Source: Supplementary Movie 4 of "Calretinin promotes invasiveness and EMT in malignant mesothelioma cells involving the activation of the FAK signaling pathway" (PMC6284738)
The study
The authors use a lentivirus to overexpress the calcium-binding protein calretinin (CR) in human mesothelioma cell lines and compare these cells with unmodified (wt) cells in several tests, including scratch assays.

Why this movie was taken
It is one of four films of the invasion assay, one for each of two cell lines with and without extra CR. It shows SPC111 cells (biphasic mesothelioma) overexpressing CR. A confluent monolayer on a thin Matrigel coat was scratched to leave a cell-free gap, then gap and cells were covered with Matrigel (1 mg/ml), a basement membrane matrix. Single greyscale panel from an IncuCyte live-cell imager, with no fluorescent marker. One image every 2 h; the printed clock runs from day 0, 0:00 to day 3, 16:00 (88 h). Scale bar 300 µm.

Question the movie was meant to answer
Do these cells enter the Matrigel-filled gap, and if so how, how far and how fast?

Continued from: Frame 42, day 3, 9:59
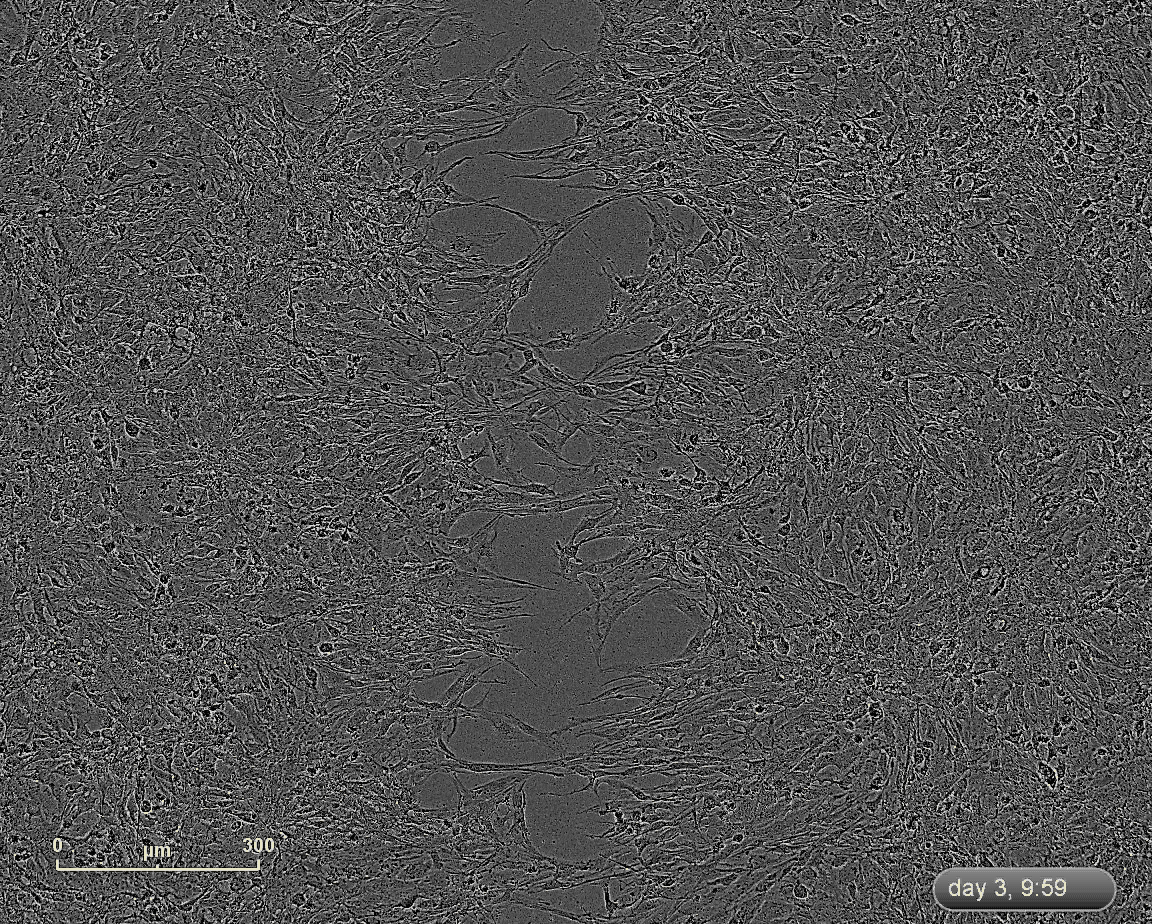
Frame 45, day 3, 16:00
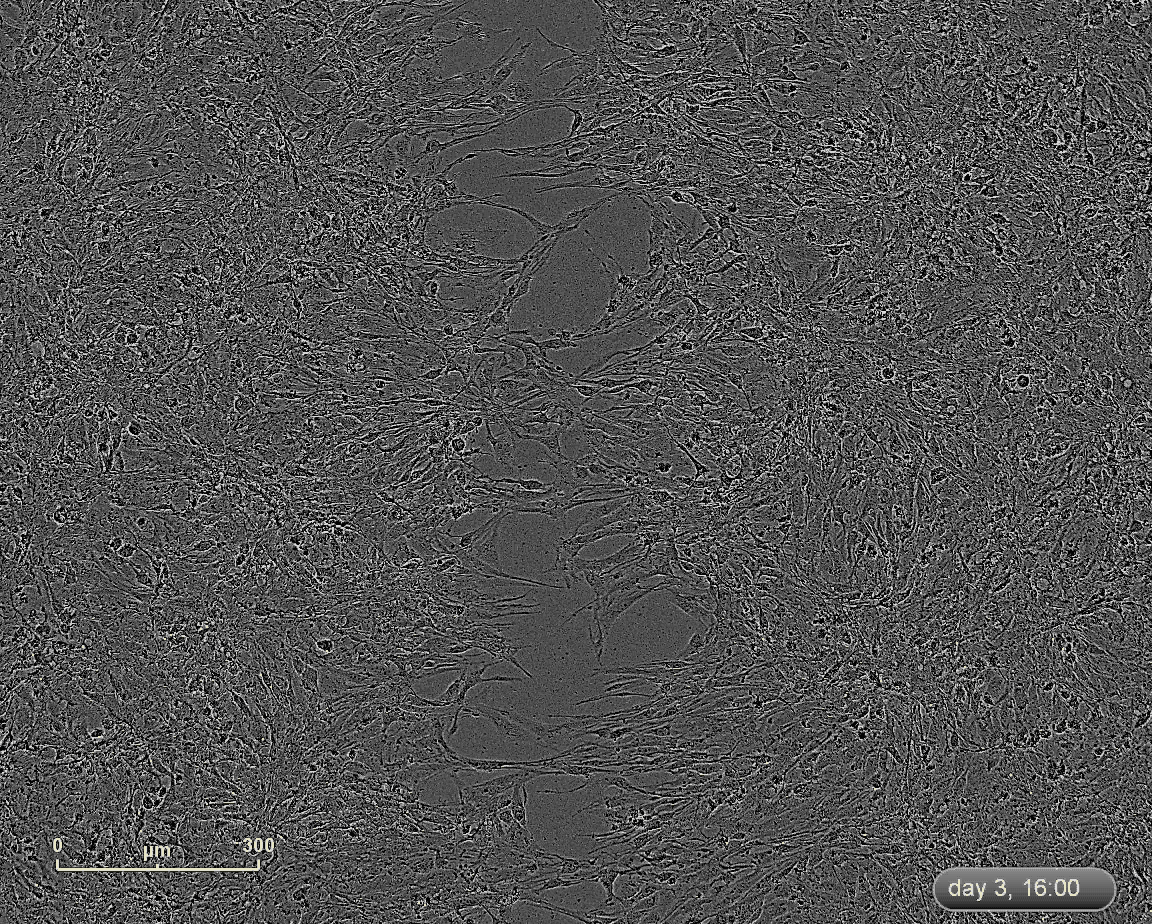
By the end, the cells have crossed the gap as a network of strands without closing it as a sheet, and over these last 6 h they mainly consolidate existing links. The Y-shaped junction holds, and the bay beside it becomes a smooth oval framed by taut strands, as expected if connected cells share tension. Elongated cells fill more of the central crossing. Below it, one leader gains only about 15 to 20 µm, yet its tip now meets or nearly meets the facing cells. Near the bottom, no new crossing forms; the bridges already there persist, with more bodies along them.

The wide lower channel and several bays stay open, with margins almost still. Two round cells in the monolayer remain round throughout, which argues against ordinary mitosis and suggests loose attachment, arrest or death.

Invasion was therefore fast early, then local and strand-led. Whether cells degraded the matrix or followed the floor remains unresolved, and calretinin's contribution cannot be read from this film alone.

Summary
SPC111 mesothelioma cells invade as connected strands led by spindle-shaped cells. At 0:00 the gap, about 500 µm wide, is cell-free. Edge cells extend processes within 2 to 4 h, and by 12 h each margin has advanced about 80 µm. It gains about 40 µm by day 1, 0:00, about 20 µm by day 1, 12:01, then nearly stalls. Leaders continue locally: processes extend first, then bodies move along the same line, with others behind. The first probable contact across the gap appears by about day 0, 22:00. Opposing strands join at a few places by day 1, 16:00 to 22:00, and elongated bodies thicken these links through days 2 and 3. Some cells in the strands round up and give way to spread cells, so division may help fill bridges, but one bridging cell stays round for 6 h or more and leaves only a remnant. On day 3 a side branch to the margin turns the crossing strand into a Y and bays become smooth arcs, as expected if strands share tension. By day 3, 16:00 a network spans the gap, but several bays remain open.

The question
Yes, the cells enter the gap, as attached, spindle-led strands rather than as a closing sheet or free single cells. Each margin moves about 7 µm/h for 12 h, 3 to 4 µm/h for the next 12 h and about 2 µm/h for the third, totalling roughly 120 µm by day 1, 0:00 and 140 to 145 µm by day 1, 12:01, with little bulk advance later. A leader tip can reach about 14 µm/h for 8 h, then stop. Strands cross the whole gap in places from day 1 onward, but closure is incomplete. The movie answers whether, how far and how fast clearly, and how only partly: it cannot show whether cells degrade Matrigel, squeeze through it or follow the floor.

The film listed as SPC111 wild type starts almost identically (about 90 µm per margin in 12 h) but slows more by day 1, 12:01, shows no bridge in the frames examined, and its gap widens again by about 45 µm from day 2 to the end. So extra calretinin goes with sustained, bridging invasion rather than a faster start. This is one well each, and the wild-type cells look granular and shrunken late, so survival may contribute. Other work reports that calretinin overexpression promotes SPC111 migration and invasion and that calretinin meets focal adhesion kinase at focal adhesions (PMC6321210).

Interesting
First, a strand kinks into a Y and bays round into smooth ovals (day 2, 22:00 to day 3, 16:00). The kink forms where a side branch ties the strand to the margin it came from. Cell contacts may carry contractile tension that both stabilises bridges and holds back the margins. I am moderately confident; cutting a strand by laser and watching recoil, or mild myosin inhibition, would test it.

Second, thin processes met tip to tip by about day 1, 10:00, paused for many hours, then one slid past its partner; another branch was withdrawn soon after meeting a neighbouring leader's tip. This could be temporary contact inhibition of movement. Confidence is low, with two cases and uncertain depth; confocal imaging of labelled membranes and cadherins at minute intervals would help.

Third, cells line up toward the gap in the strands but not deep in the monolayer, where no net alignment develops over 88 h. Orientation therefore seems to come from the free edge, through protrusion or tension, rather than from a general shift of the culture. The contrast is clear, its cause is not; compare unscratched and Matrigel-free cultures, block myosin, and stain for epithelial and mesenchymal markers.

